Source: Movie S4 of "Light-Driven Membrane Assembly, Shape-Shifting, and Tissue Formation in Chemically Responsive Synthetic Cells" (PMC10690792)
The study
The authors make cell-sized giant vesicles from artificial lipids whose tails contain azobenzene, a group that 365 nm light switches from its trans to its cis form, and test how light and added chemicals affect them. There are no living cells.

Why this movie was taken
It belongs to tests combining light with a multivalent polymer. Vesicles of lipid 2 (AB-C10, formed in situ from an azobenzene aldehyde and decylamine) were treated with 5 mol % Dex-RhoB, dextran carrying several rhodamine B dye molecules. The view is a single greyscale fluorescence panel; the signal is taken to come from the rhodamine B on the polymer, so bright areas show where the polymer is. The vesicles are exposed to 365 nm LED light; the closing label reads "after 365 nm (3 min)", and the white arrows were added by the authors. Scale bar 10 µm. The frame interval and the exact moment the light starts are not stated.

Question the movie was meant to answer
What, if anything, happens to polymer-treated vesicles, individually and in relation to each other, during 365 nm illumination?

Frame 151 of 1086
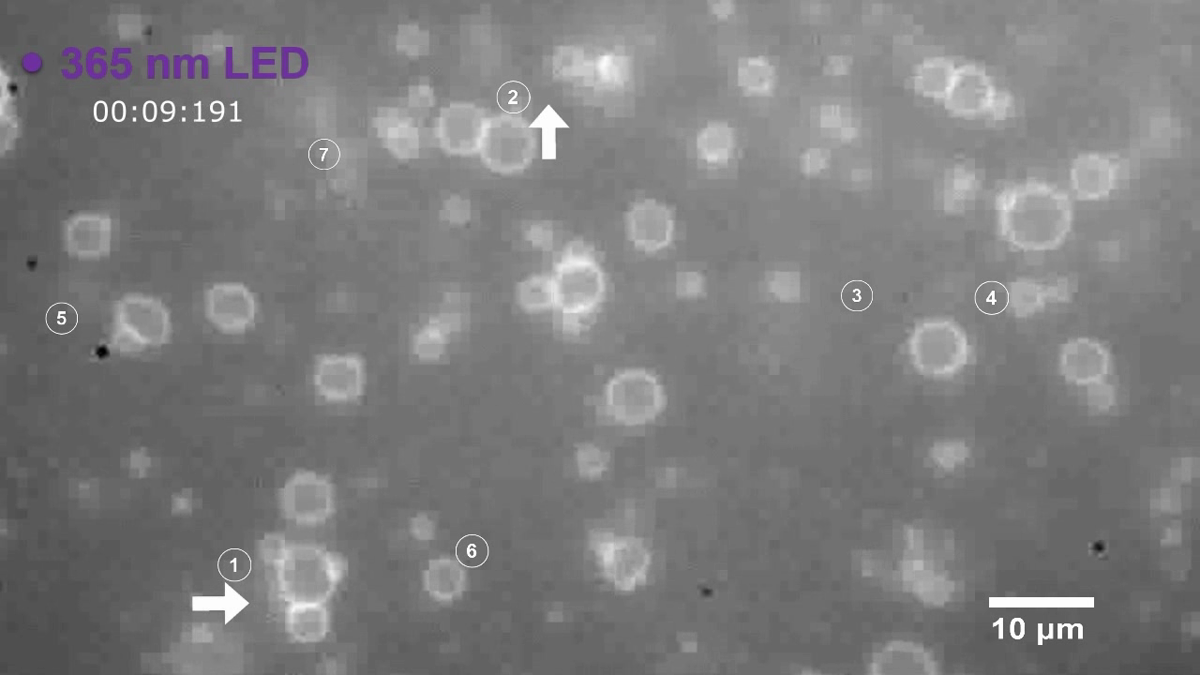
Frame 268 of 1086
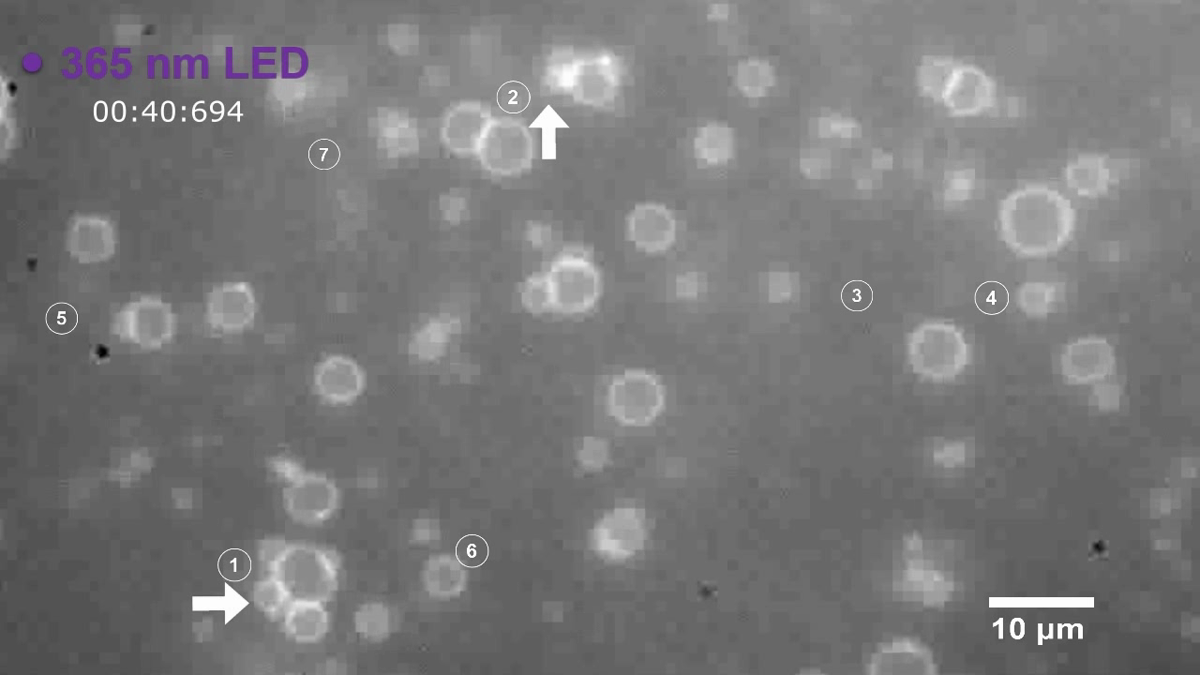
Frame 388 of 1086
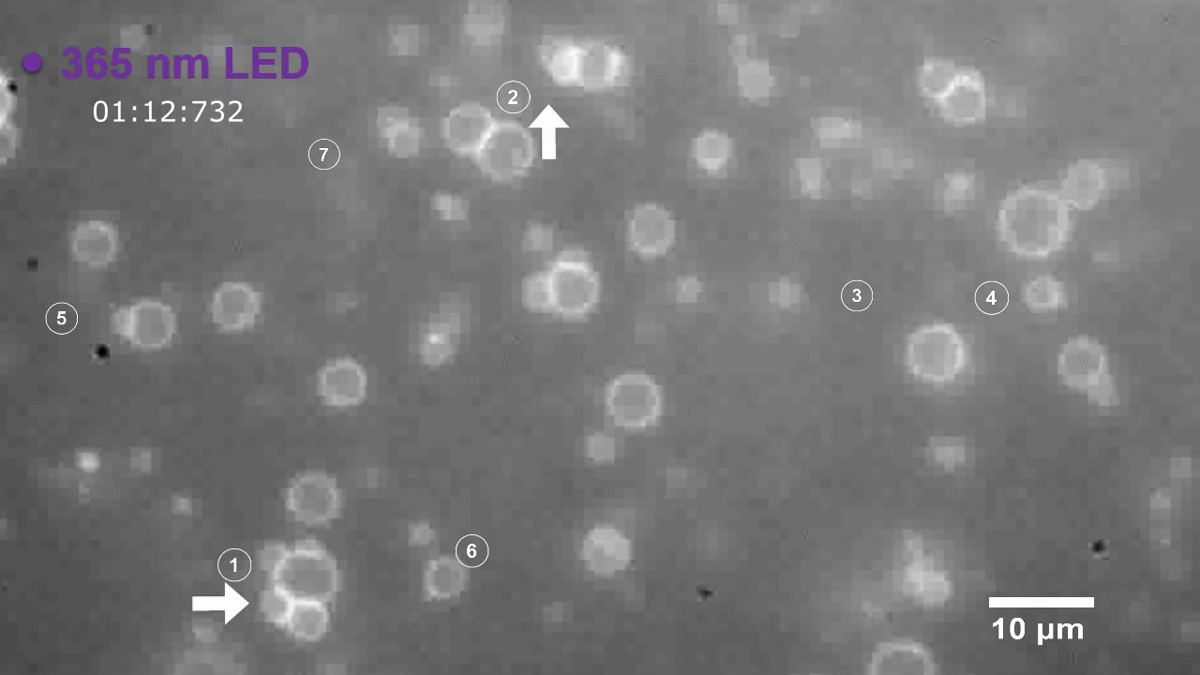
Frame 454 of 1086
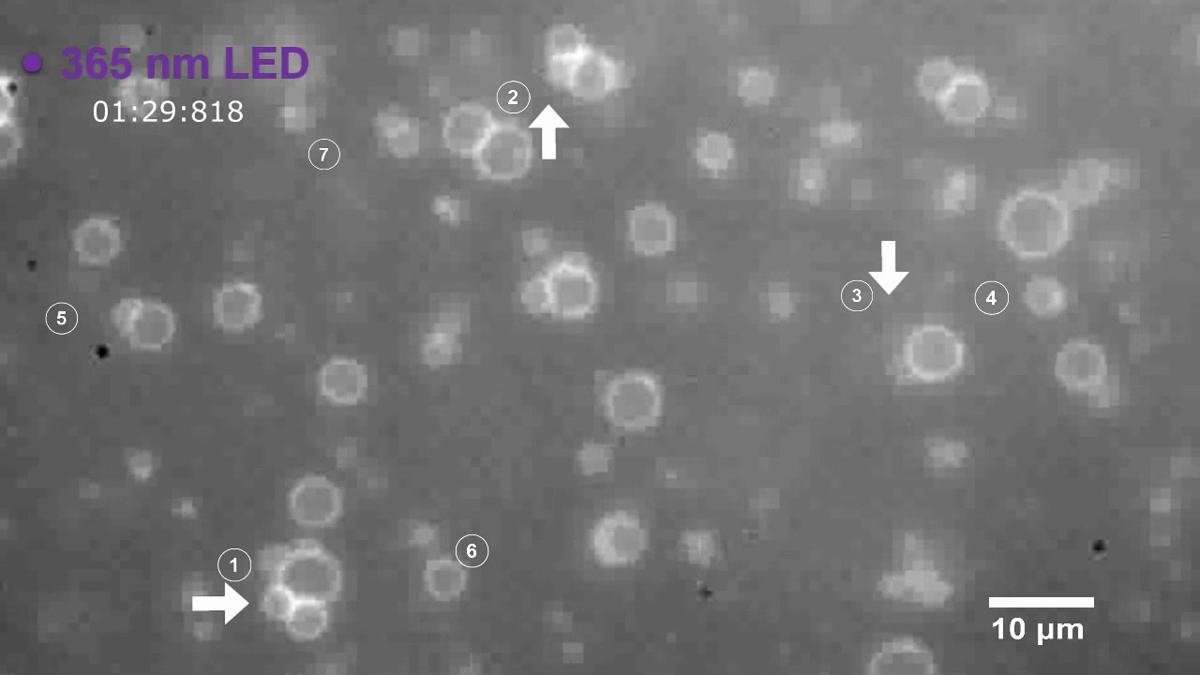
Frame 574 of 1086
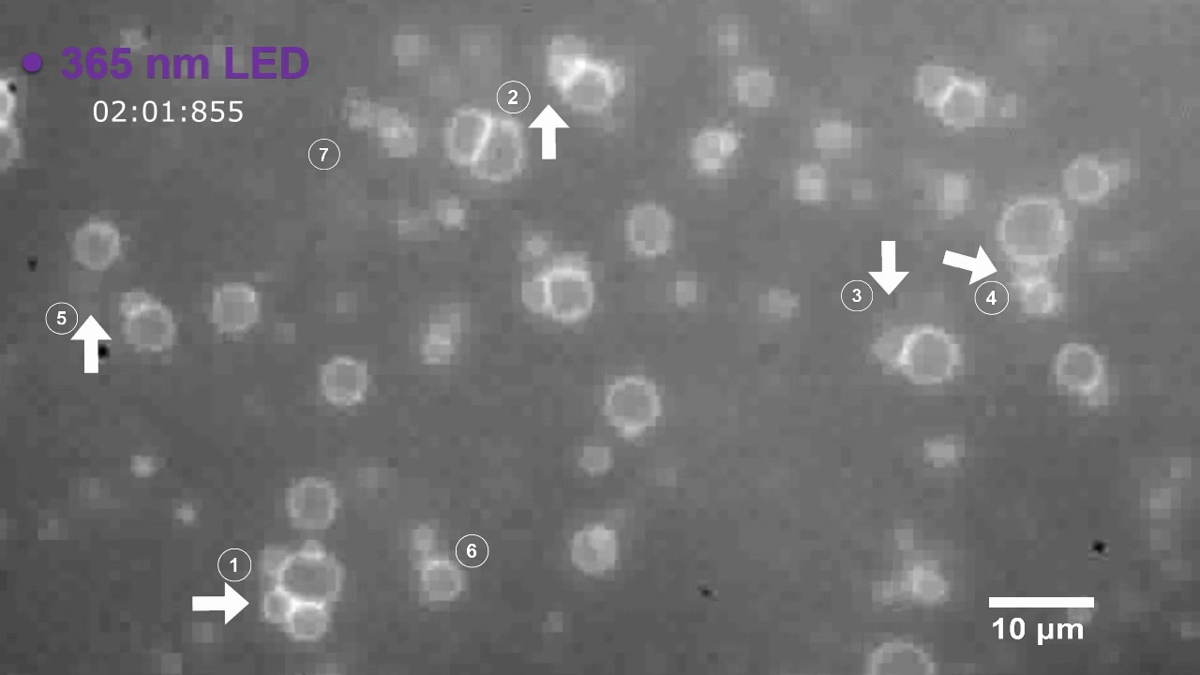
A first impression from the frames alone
Contact growth stalls for about a minute, then zips within about 30 s and stops. Seen: centres close from about 4.7 to 4.0 µm in the first 33-41 s of light, hardly change until about 90 s, fall to about 2.0 µm by 122 s, then plateau while a bright wall persists. The late, sudden step is not explained by the background. Established: azobenzene isomerises on picoseconds, so the membrane switching rate is set by light dose and usually settles in seconds under a strong LED. Inference: the late step needs a slower gate, such as reaching a critical cis fraction under a weak LED, removal of polymer or water from the gap, nucleation of a tight-adhesion patch, or accumulation of dextran bridges. The plateau would be reached when the spare area is used up.

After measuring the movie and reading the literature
One touching vesicle pair creeps, then zips
Under ultraviolet light one pair of polymer-coated artificial vesicles flattened slowly against each other for almost two minutes, then nearly tripled its shared contact area, mostly within about ten seconds, and stopped; none of the three other touching pairs that could be measured jumped at that moment.

Azobenzene vesicles coated with rhodamine-dextran stick together under 365 nm light and form flat shared walls. The first reader reported that one pair closed quickly, stalled for a minute, zipped within 30 s and stopped.

What could not be tested comes first: the cause. That needs varied light, confocal stacks and uncompressed frames. And the step is seen in 1 of 4 measurable touching pairs.

The zip and plateau are real. Centre distance falls at 0.111±0.007 µm/s from 109 to 119 s, against 0.009 just before and 0.002 after, so it lasts about 9 s. Clean frames on either side show the wall growing from 2.8-3.0 to 4.7 µm and the contact disc from about 6 to 17 µm²; nine fit settings agree. The stall is not real: the centres keep approaching at 0.0062±0.0005 µm/s from 41 to 90 s.

Tilt cannot lengthen the wall, so it is unlikely. Volume-corrected area rises 1.3 % up to 95 s and 7 % by 148 and 204 s, inside the paper's 26±15 % expansion. A plateau set by spent spare membrane is therefore plausible. Against this, raw volumes wander by 5-15 %, and isolated vesicles do not visibly swell.

The gate is probably local to the pair. Across the step, pair A did not close (2.64 to 2.74 µm), D closed slightly (3.03 to 2.77), and B did not jump (3.18 to 3.15). This speaks against a threshold shared by the whole field. B, however, closed about 1 µm between 33 and 95 s in a poor fit, so delayed closing at other times is not excluded. Tracked vesicles show no common jolt, but other contacts formed at about 112-125 s and the lamp was handheld, so local flow remains possible. Wall brightness gives no sign of large lasting polymer loss, but it is a weak measure.

The paper reports the cross-linking, with endpoint images only (Figs 4, 5, S15-S17). Nearest known is light-made membrane area spent on adhesion within 2-9 s (PMC11187966); growing, saturating lectin junctions (PMC5792463) and a slow-then-fast adhesion model (PMC2715897) are related. What is left as new is a long creep before a fast step between two vesicles, seen once. Tracking many pairs would show whether it is general.

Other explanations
Local gates (65 % together) are given above. A small merging vesicle: a bright spot sits near the wall top in frames 555-573, but compression prevents a test. Nucleation: the onset is abrupt, but contact was already growing.

1. Jolt, flow or lamp movement (about 12 %). For: the lamp is handheld, and contacts 4-6 are flagged at about 112-125 s. Against: no common shift, focus or background step. A local flow is not excluded.

2. Field-wide cis threshold (about 8 %). For: light dose at the sample is unknown. Against: 0 of 3 other pairs stepped at 109-119 s under the same lamp. A threshold that differs between vesicles is not excluded.

3. Water or polymer drainage from the gap (about 6 %). Wall/rim ratio shows no large lasting loss (2.2 before, 2.0-2.1 after), but it is a weak measure and water is not visible.

4. Tilt through focus (about 4 %). Tilt shortens projected D but cannot lengthen the wall from 2.8-3.0 to 4.7 µm. The axis does turn in plane by about 20°; there is no z-stack.

5. Transient pore losing volume (about 3 %). Measured volume does not fall, but the error is 5-15 %.

6. Compression artefact (about 2 %). Clean frames on both sides show the change; the 9 s duration is less sure.

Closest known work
Nearest, PMC11187966 (opened, passages): UV on azo-PC giant vesicles makes spare membrane that is spent on adhesion to a condensate within 2-9 s; adhesion is calculated to beat tubulation. Same: light-made area feeds contact growth in seconds, limited by spare area. Differs: droplet partner, other lipid, no polymer bridge. Left as new: a roughly 110 s creep before a 9 s step between two vesicles, in 1 pair.

PMC5792463 (opened, passages): lectins turn contact spots between giant vesicles into long junctions that grow and saturate, differently for different vesicles. Differs: no light, tens of minutes, lectin accumulates.

PMC2715897 (opened, passages): theory of slow first SNARE binding, then a fast self-promoting patch, dependent on tension. Differs: model, proteins.

PMC10625111 (opened, passages): azo-PC area gain of 20-30 % and shape change within seconds. Differs: no vesicle pair adhesion.

Seen in searches only: PMC9536078, PMC9780837, PMC12378535.

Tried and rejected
- First fit started on black title frames and failed; redone.
- End-to-end and wall/rim values before about 30 s are spoiled by the arrow overlay; not used.
- Arrow-3 pair before about 115 s, bottom pair B after about 143 s and arrow-5 pair: tracking fails or no contact. B's falls at 33-95 s are poorly fitted and are reported as possible counter-evidence.
- In a check the wall for A and D before light fits as zero and radii may be low; only within-pair changes at 95 to 148 s were used.
- D's apparent 0.55 µm fall near 171 s has poor fit quality and no visible event.
- Corrected from my first version: volume "within about 10 %" is really +5 to +15 % in a check, and the 11-17 % area gain is 7 % after volume correction.
- "Stall" and "30 s zip" rejected.

